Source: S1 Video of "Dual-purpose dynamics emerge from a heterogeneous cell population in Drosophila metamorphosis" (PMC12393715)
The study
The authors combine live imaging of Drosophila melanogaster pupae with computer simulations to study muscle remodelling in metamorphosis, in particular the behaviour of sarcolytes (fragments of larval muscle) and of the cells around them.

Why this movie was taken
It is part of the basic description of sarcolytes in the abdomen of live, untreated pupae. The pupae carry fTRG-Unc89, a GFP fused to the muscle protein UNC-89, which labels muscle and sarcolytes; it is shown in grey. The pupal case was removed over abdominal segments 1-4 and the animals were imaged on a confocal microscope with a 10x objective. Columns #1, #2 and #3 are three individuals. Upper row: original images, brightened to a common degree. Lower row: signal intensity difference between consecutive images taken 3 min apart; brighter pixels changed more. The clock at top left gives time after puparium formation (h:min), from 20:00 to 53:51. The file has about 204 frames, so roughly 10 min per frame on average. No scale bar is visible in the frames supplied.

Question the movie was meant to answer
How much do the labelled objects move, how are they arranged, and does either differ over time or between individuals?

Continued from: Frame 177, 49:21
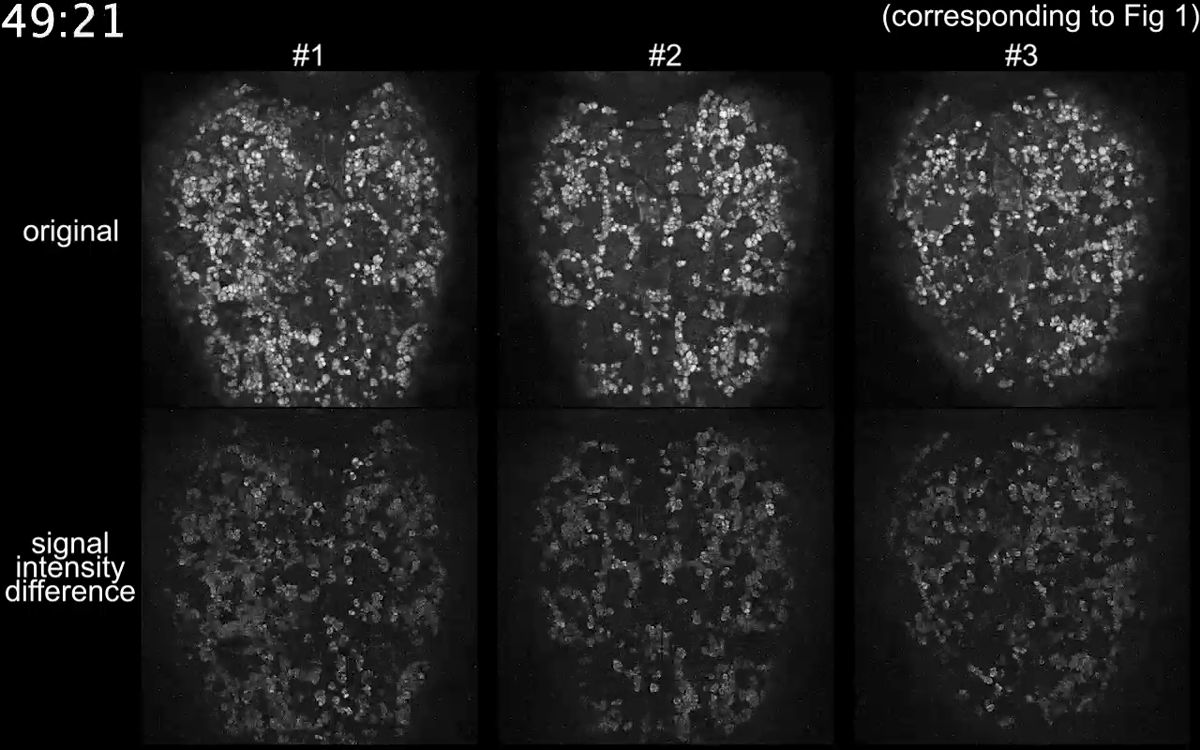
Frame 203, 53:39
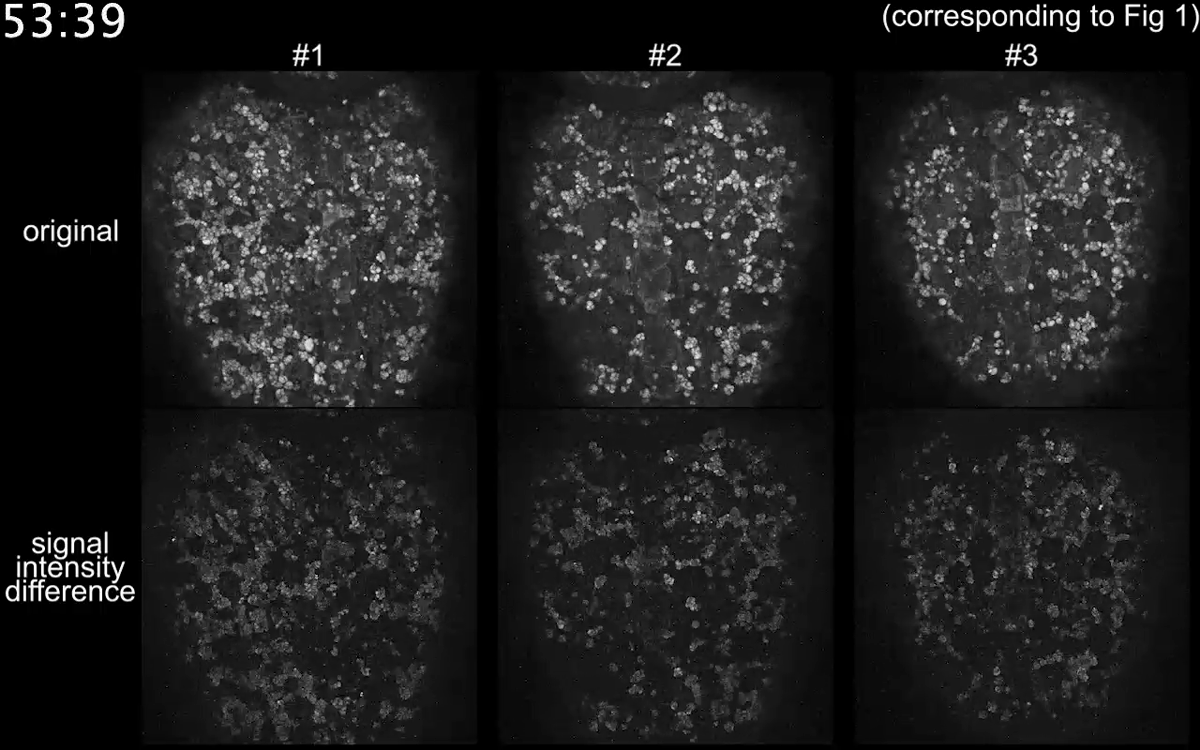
The dorsal vessel probably lies against the body wall along the midline now, and sarcolytes stay largely to either side of it. In #3 a broad, segmented strip with sharp edges is plain from about 51:21; #2 shows a similar pale strip in sections, and #1 a fainter one with a brighter patch. Cardiac muscle could carry UNC-89, and the strip in #3 also shows faintly in the difference image, as beating would produce, though drift or a depth change could too. In other pupae the heart resumes beating at about 48 h, after a pause through most of the second day (PMC4565115). This favours the heart over my alternative of developing adult muscle.

In #2 the lengthwise rows break into small clusters by 53:39, and visible sarcolytes there drop by about a fifth, against about a tenth in #1 and #3. Sinking and digestion would both do this. The dense flank of #1 also evens out, while rounded gaps, perhaps fat body cells, remain. The large flank gap in #3 has kept its place throughout, with a faint uniform signal inside it.

The 3-min differences are now low in all three animals compared with 20 h. The original signal has dimmed slightly too, but sarcolytes remain abundant. Slower movement is therefore the shared trend, while local arrangement stays individual, and wholesale clearance has not occurred by 53:39.

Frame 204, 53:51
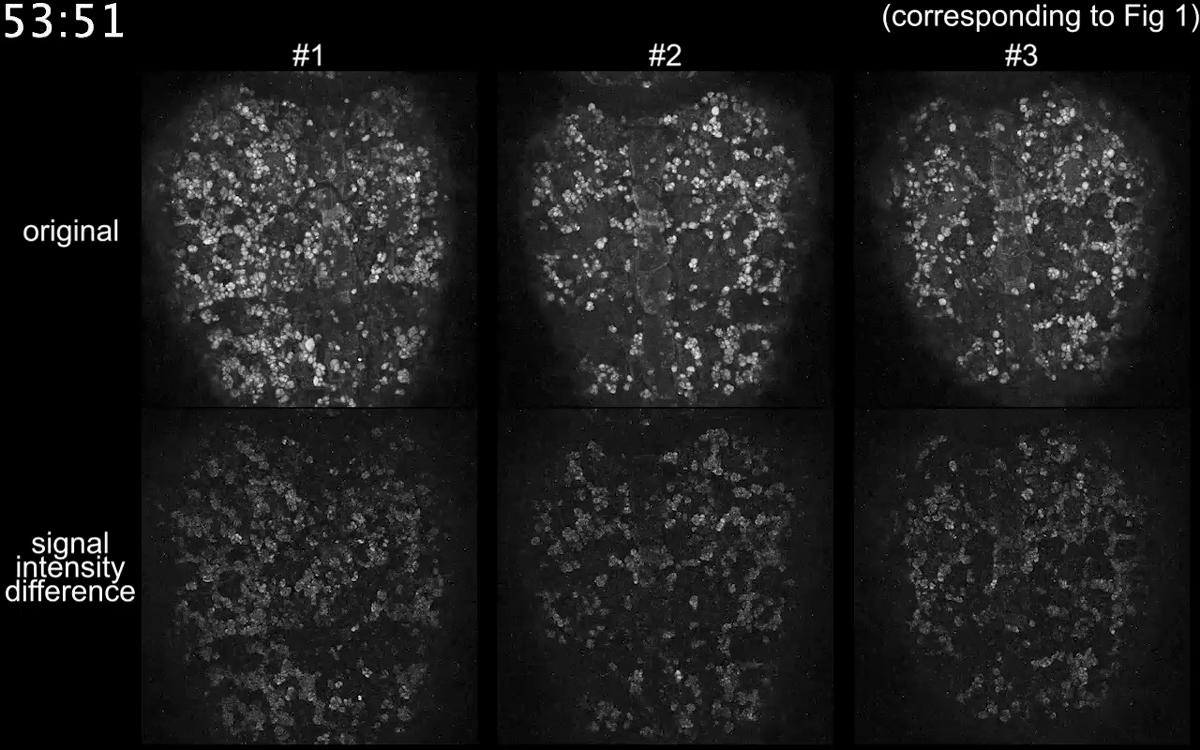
The sarcolytes largely keep their places over these last 12 minutes. In #1 the large bright piece near the posterior midline and its neighbouring clusters can be matched one to one, as can the posterior flank groups in #2 and #3. Overall about two-thirds to three-quarters of pieces have a match within half a sarcolyte's width, where chance alone would give about one in five; around 30 h, little over two-fifths did so over a slightly shorter interval. This fits the slowing inferred from the dim 3-min differences, although 12 minutes is a short test. Many pieces that barely shift still show as grainy discs in the difference images, so some of that remaining signal is probably small jostling or image noise, not travel.

The midline strip in #2 has clear crosswise bars, like those in #3. This favours the heart, whose wall muscle has circular fibres. A dark curved line still crosses the midline beside the patch in #1, and similar lines lie in #2 and #3; they are perhaps unlabelled tracheae.

Sarcolytes remain abundant at the end, so most have slowed, without stopping, well before being cleared.

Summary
Pupae dismantle most larval abdominal muscle into sarcolytes, rounded pieces that here still carry UNC-89-GFP. At 20:00 hundreds of them surround paired oblique muscles, probably the spared dorsal internal oblique fibres. Until about 34 h the sarcolytes behave as a loose suspension: clumps form and disperse within tens of minutes. The muscles meanwhile remodel. They shorten and narrow from 20 to 24 h, then from about 24:30 to 29 h slide back and swing toward the body's long axis, and they remain as faint, thin bands by 32–36 h. A sparse anterior midline is present in #3 from about 22 h, and from about 28–30 h the sarcolytes of all three animals sort toward the two flanks; the lane is incomplete and its rear refills. From about 35 h the sarcolytes slow steadily in every animal, and the layout of filled and empty areas becomes longer-lived. By 50–54 h a barred midline strip, probably the heart, shows. Visible sarcolytes peak near 45 h and then fall by about a fifth in #1 and #3 and nearly a third in #2, so some may be sinking or being cleared, but wholesale clearance has not happened by 53:51. Fat body and hemocytes were unlabelled, so their roles are inferred.

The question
The movie answers it largely. Sarcolytes move within 3 min at every age. Mobility is high and roughly level from 20 to 34 h, then declines: pieces with a match within half a sarcolyte's width in the next image, 9–12 min later, rise from little over two-fifths near 30 h to nearly three-fifths at 40:39 and about seven-tenths after 49 h (chance about one-fifth). The timing is nearly the same in all three animals, and sarcolytes dim too little to explain it. The sarcolytes change from scattered clumps (20:00) to flank populations with a sparse midline (30:30), then to seams and clusters around gaps (49:21, 53:51). Local patterns differ between individuals, while the age trend is shared. Most pieces cannot be followed across 10-min gaps while mobile, and no scale bar is visible, so speeds remain unmeasured.

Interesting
1. The oblique muscles lose about four-fifths of their UNC-89 signal between 20 and 31 h, narrow to about three-fifths in #1, and turn by about 15–30 degrees, while sarcolytes stay bright. In other work these muscles lose about two-thirds of their diameter early in pupation while changing position and orientation, and autophagy promotes the atrophy (PMC4785973). Confidence is good for the shape change, lower for its cause, because depth and a reshaping body wall also contribute. Deep stacks with a muscle membrane marker, with and without Atg gene knockdown, would test it.

2. The sparse midline lies where the barred strip later appears. I am fairly confident the strip is heart, less so that it excludes debris. Pumped flow is an unlikely cause of the early lane, since in other pupae the heart pauses through most of the second day (PMC4565115). Imaging with a cardiac marker, and removing the heart, would test this.

3. Rounded gaps several sarcolytes wide range from under an hour to about four hours early on, and one in #3 holds for more than six hours late. Fat body cells, which swim in younger pupae (PMC12148041), could push debris aside, and their later packing could slow it; fixed tissue could explain the longest-lived gaps. Confidence is moderate for the gaps and low for the cause. Two-colour imaging of fat body and sarcolytes, plus fat body ablation, would test both.

